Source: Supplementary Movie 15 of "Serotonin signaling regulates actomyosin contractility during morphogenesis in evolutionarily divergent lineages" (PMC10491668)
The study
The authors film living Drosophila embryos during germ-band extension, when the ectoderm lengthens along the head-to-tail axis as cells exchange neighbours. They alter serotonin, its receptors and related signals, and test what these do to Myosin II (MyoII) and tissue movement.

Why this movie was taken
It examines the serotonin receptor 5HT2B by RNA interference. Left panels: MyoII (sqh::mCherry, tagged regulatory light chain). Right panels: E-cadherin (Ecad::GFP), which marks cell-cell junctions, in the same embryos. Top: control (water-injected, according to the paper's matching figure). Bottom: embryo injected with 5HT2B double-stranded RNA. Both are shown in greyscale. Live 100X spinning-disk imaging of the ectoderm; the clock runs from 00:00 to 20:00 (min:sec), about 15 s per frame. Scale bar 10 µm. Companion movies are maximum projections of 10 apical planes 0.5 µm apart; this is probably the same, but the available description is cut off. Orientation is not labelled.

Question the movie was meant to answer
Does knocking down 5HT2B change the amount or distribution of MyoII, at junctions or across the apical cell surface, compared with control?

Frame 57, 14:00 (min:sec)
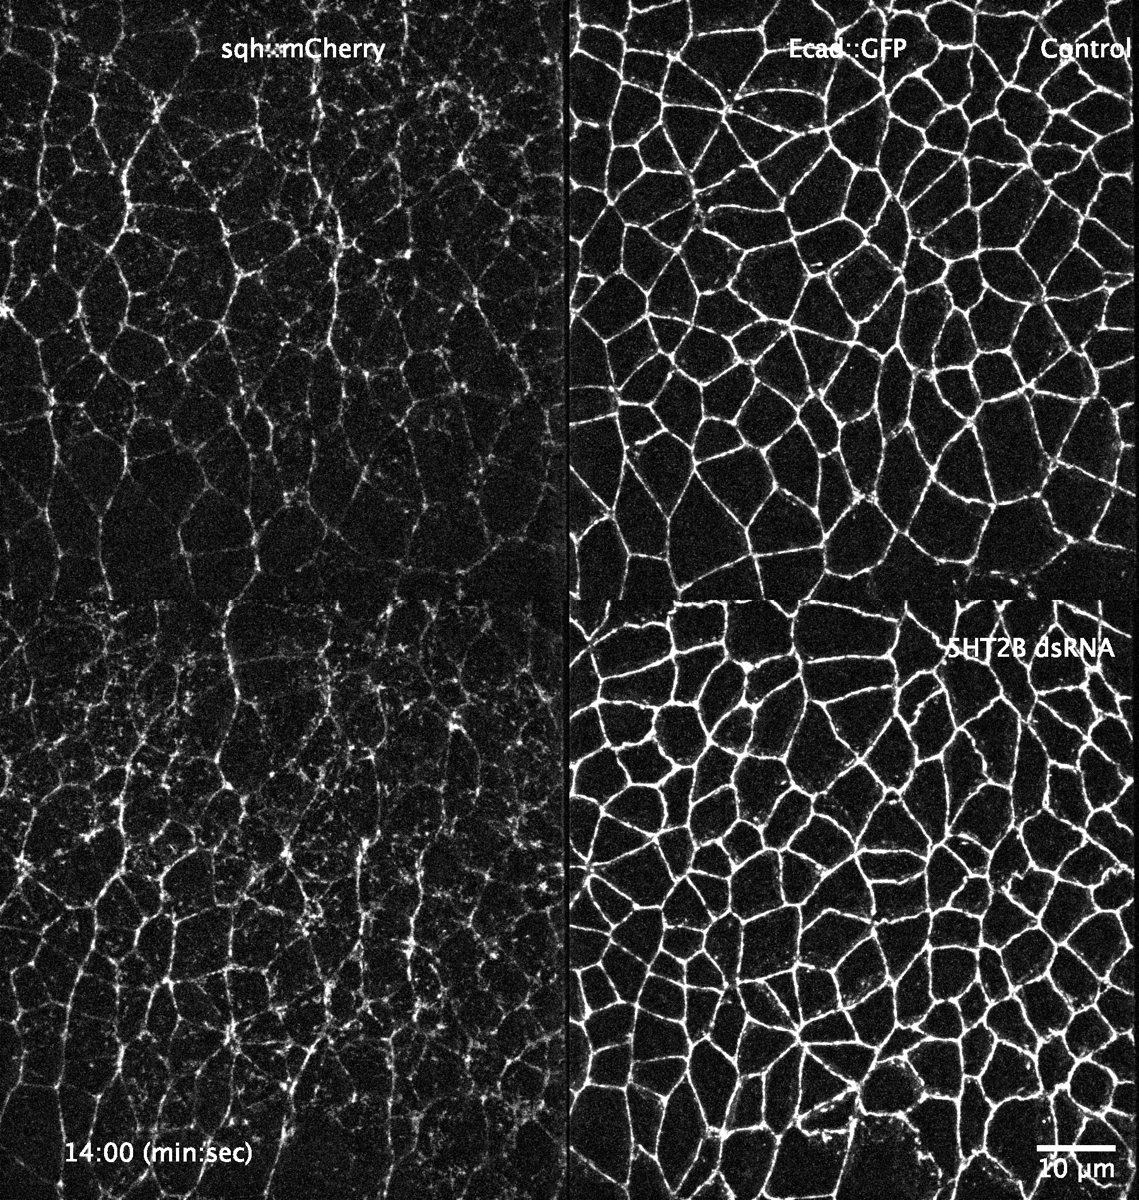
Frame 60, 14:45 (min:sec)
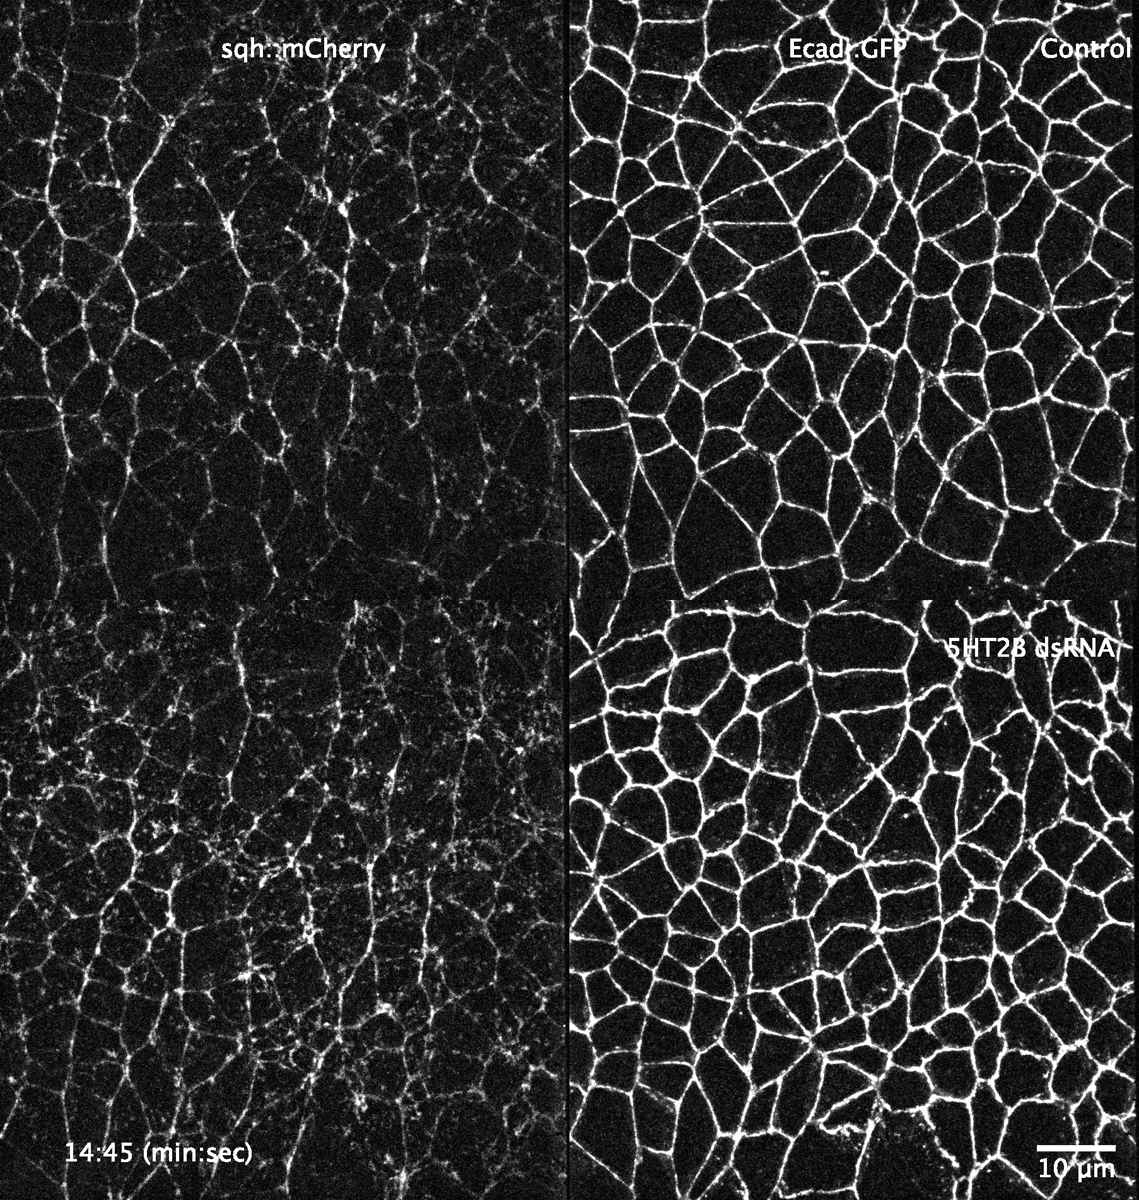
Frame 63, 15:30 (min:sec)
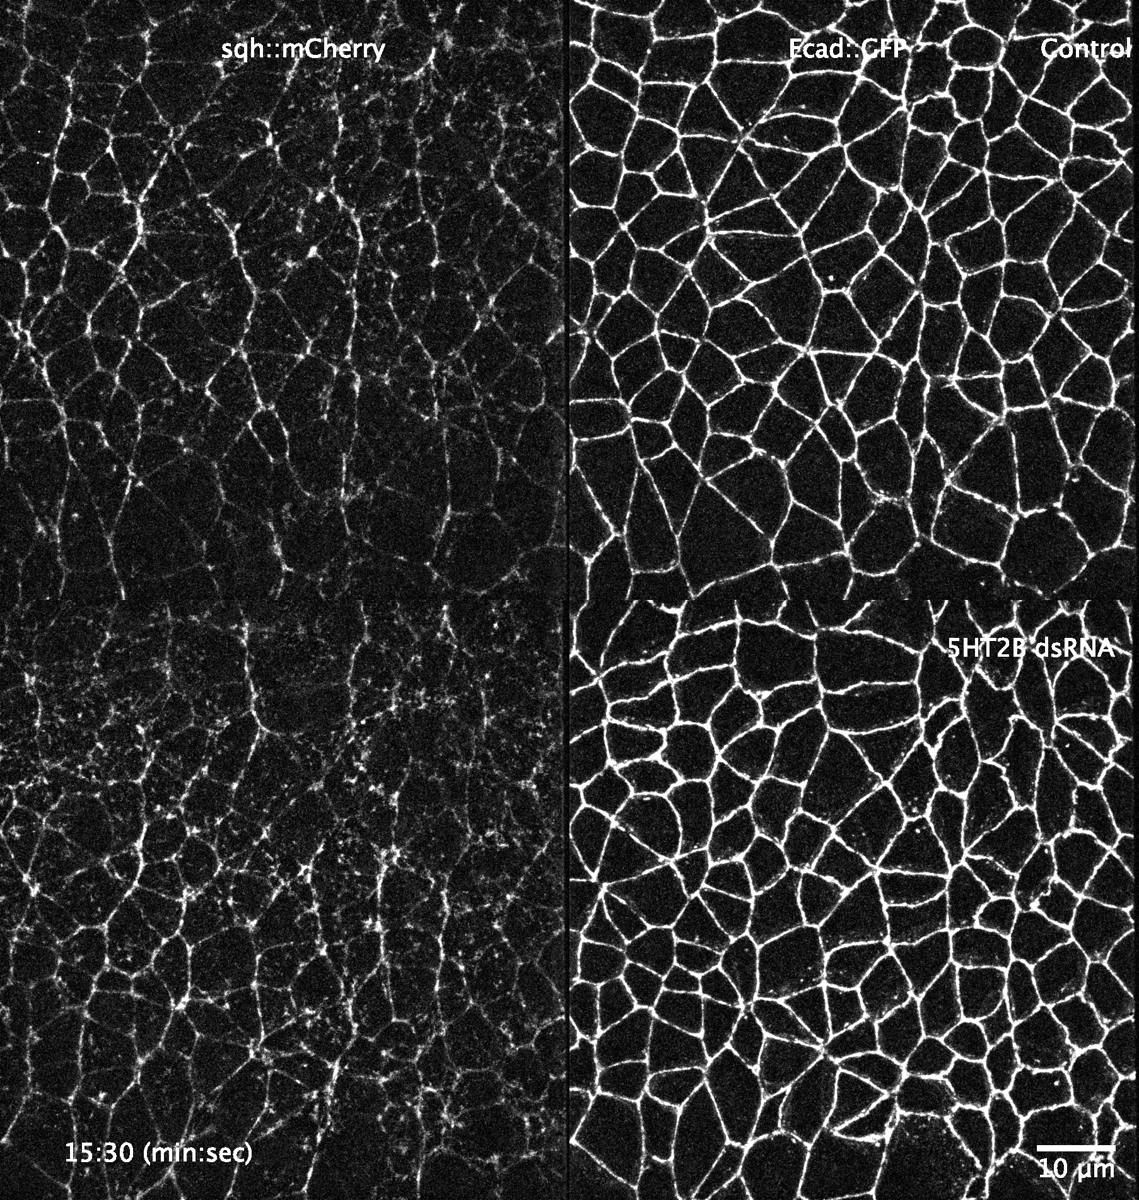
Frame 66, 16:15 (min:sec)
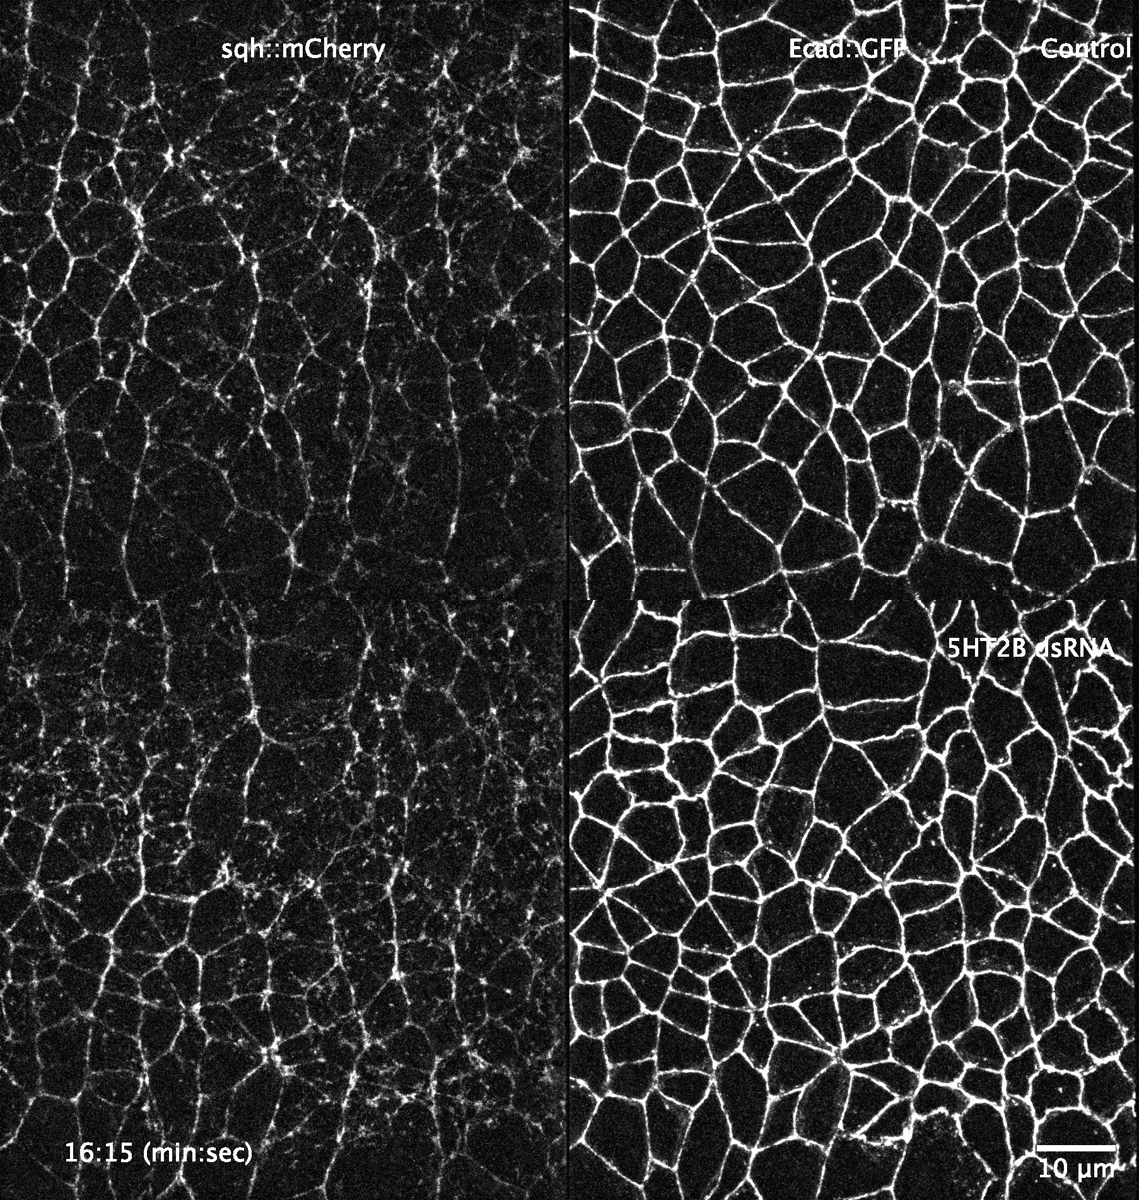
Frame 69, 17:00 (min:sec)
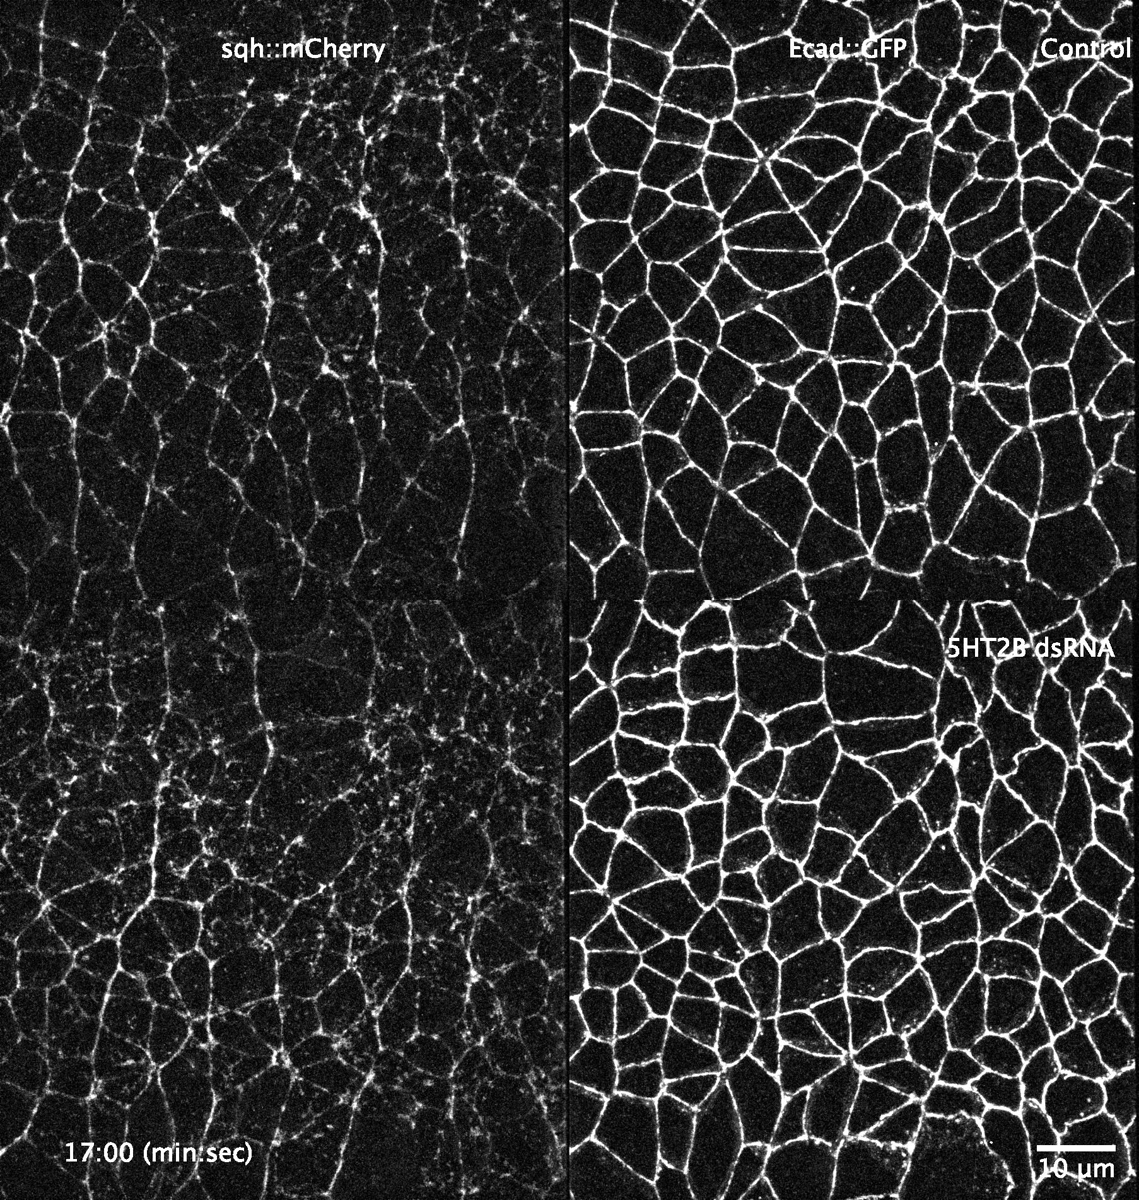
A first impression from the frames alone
A small group of cells enlarges, thins its junctions and loses medial MyoII while the neighbours on the midline side are flattened. Seen: from about 14:00 several apices here are broad and elongated head to tail. By 18:00-20:00 at least two are very large, rounder and smooth-bordered, with faint E-cadherin and almost no MyoII inside. Thin cells below them stay flattened along the same axis, and a small apex there puckers at the end. Established: cells entering mitosis in this ectoderm round up and remodel apical actomyosin and junctions, and they do so in stereotyped mitotic domains. Inference: this may be a mitotic domain starting to enter division. It would then date the embryo, remove medial MyoII locally despite receptor depletion, and load its neighbours. The early head-to-tail elongation before rounding is less expected and suggests the cells may first be stretched passively.

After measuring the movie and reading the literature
Dorsal cells swell, probably entering division
Near the end of the film two fully measurable cells on the dorsal side of a fly embryo swell and round up, most likely because they are starting a scheduled division that also happens in untreated embryos.

Neither of the two measured cells is seen to divide, and there is no chromatin marker, so mitosis is inferred. The flattening of a whole neighbouring row was tested and did not hold.

What is seen: two cells fully in view at the dorsal edge of one 5HT2B-depleted embryo grow from 70 and 94 to 115 and 137 um2 between frames 61 and 81, when the field median is 27 and the next largest cell is 69. Both become rounder; only the right-hand one was first clearly elongated head to tail. Their shared junction loses about a quarter of its E-cadherin peak. At the end medial MyoII is at the floor of the neighbour range in the right-hand cell, but was already low when it came into view; in the left-hand cell it dips and returns. The thin cell under the right-hand giant goes from 4.7 to 2.8 um thick. Among all 7 trackable contacting cells, however, only 2 thinned, no more often than 21 of 58 cells elsewhere.

The likely explanation is ordinary. In the last minutes, similar round, MyoII-poor dorsal cells appear in 6 of 10 embryo panels from four companion movies, including three untreated controls. In 4 of the 10 a dense MyoII arc or bar forms there, as in cytokinesis. The control beside this embryo lacks such cells, perhaps through age or field position; that is untested. The paper starts its clock 20 min before divisions in the dorsal ectoderm, so this film ends when they are due.

Early head-to-tail elongation does not require passive stretching. In wild-type embryos medial MyoII falls 13 min before cytokinesis, area rises a minute later and elongation is gradually lost. Stretching may still contribute; this film cannot separate the two.

The source paper uses these divisions only as a time reference. Fig. 5 covers T0 to T10 as tissue averages and Fig. 1 stops at T15. A 2024 wild-type study with the same markers describes rounding, MyoII loss and, at tissue level, transient head-to-tail elongation of adjacent lateral cells. Our single thinning cell agrees with that but does not demonstrate it. What is left is that comparable rounding occurs in 5HT2B-depleted and mutant embryos, in very few cells. As a caution (inference), medial MyoII averages taken in the last minutes could include mitotic cells.

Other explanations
1. Curvature or focal-depth artefact: under 5% for the enlargement. It may add to dimming, but cells at the same height keep normal size and brightness and A and B enlarge while moving inwards. No z-stack to test it.
2. Effect of 5HT2B depletion: under 4%. Such cells occur in three untreated controls. Against this dismissal: the matched Movie 15 control lacks them; one embryo, which may differ in age or field position.
3. Passive head-to-tail stretch before mitosis: about 20% as a contribution. Only B is elongated. Published prophase order (medial MyoII falls at -13 min, area rises from -12, elongation falls from -11 to -2.5 min before cytokinesis) fits without it. Untestable here because B is out of frame earlier.
4. Squamous spreading or dying cells: under 3%; not tested directly, but comparable cells in controls show cytokinesis-like MyoII.

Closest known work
PMC11165716 (opened), Development 2024, wild-type E-cadherin-GFP; sqh-mCherry embryos, 764 divisions of which 178 in non-neural ectoderm (NNE). Same: early-dividing NNE rounds; apicomedial MyoII falls, area rises, elongation falls before cytokinesis; NNE expansion coincides with lateral cells becoming smaller and head-to-tail elongated, proposed as compression; NNE divisions mildly head-to-tail biased. Differs: no serotonin-receptor depletion. Left as new: only that comparable rounding is seen in 5HT2B-depleted and 5HT2B-/- embryos.
PMC7132200 (abstract only): Drosophila pseudostratified cells lower E-cadherin on rounding; other tissue.
PMC12951602 (abstract only): ectoderm divisions challenge the mesectoderm boundary; related only.

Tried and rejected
Row-wide neighbour flattening, which an earlier draft accepted at about 80%: tested and not supported. Medial MyoII loss as a property of the group: 1 of 2 cells only. Tracking before about frame 57 (cells leave the field) and split segmentations of the thin cell were discarded and replaced by seed propagation. Wide-ring E-cadherin replaced by ridge peak. A check's lists of largest cells mix round and ordinary cells; one large Movie 2 control cell (92 um2) has high MyoII (25.6% puncta) as it forms the bright bar.

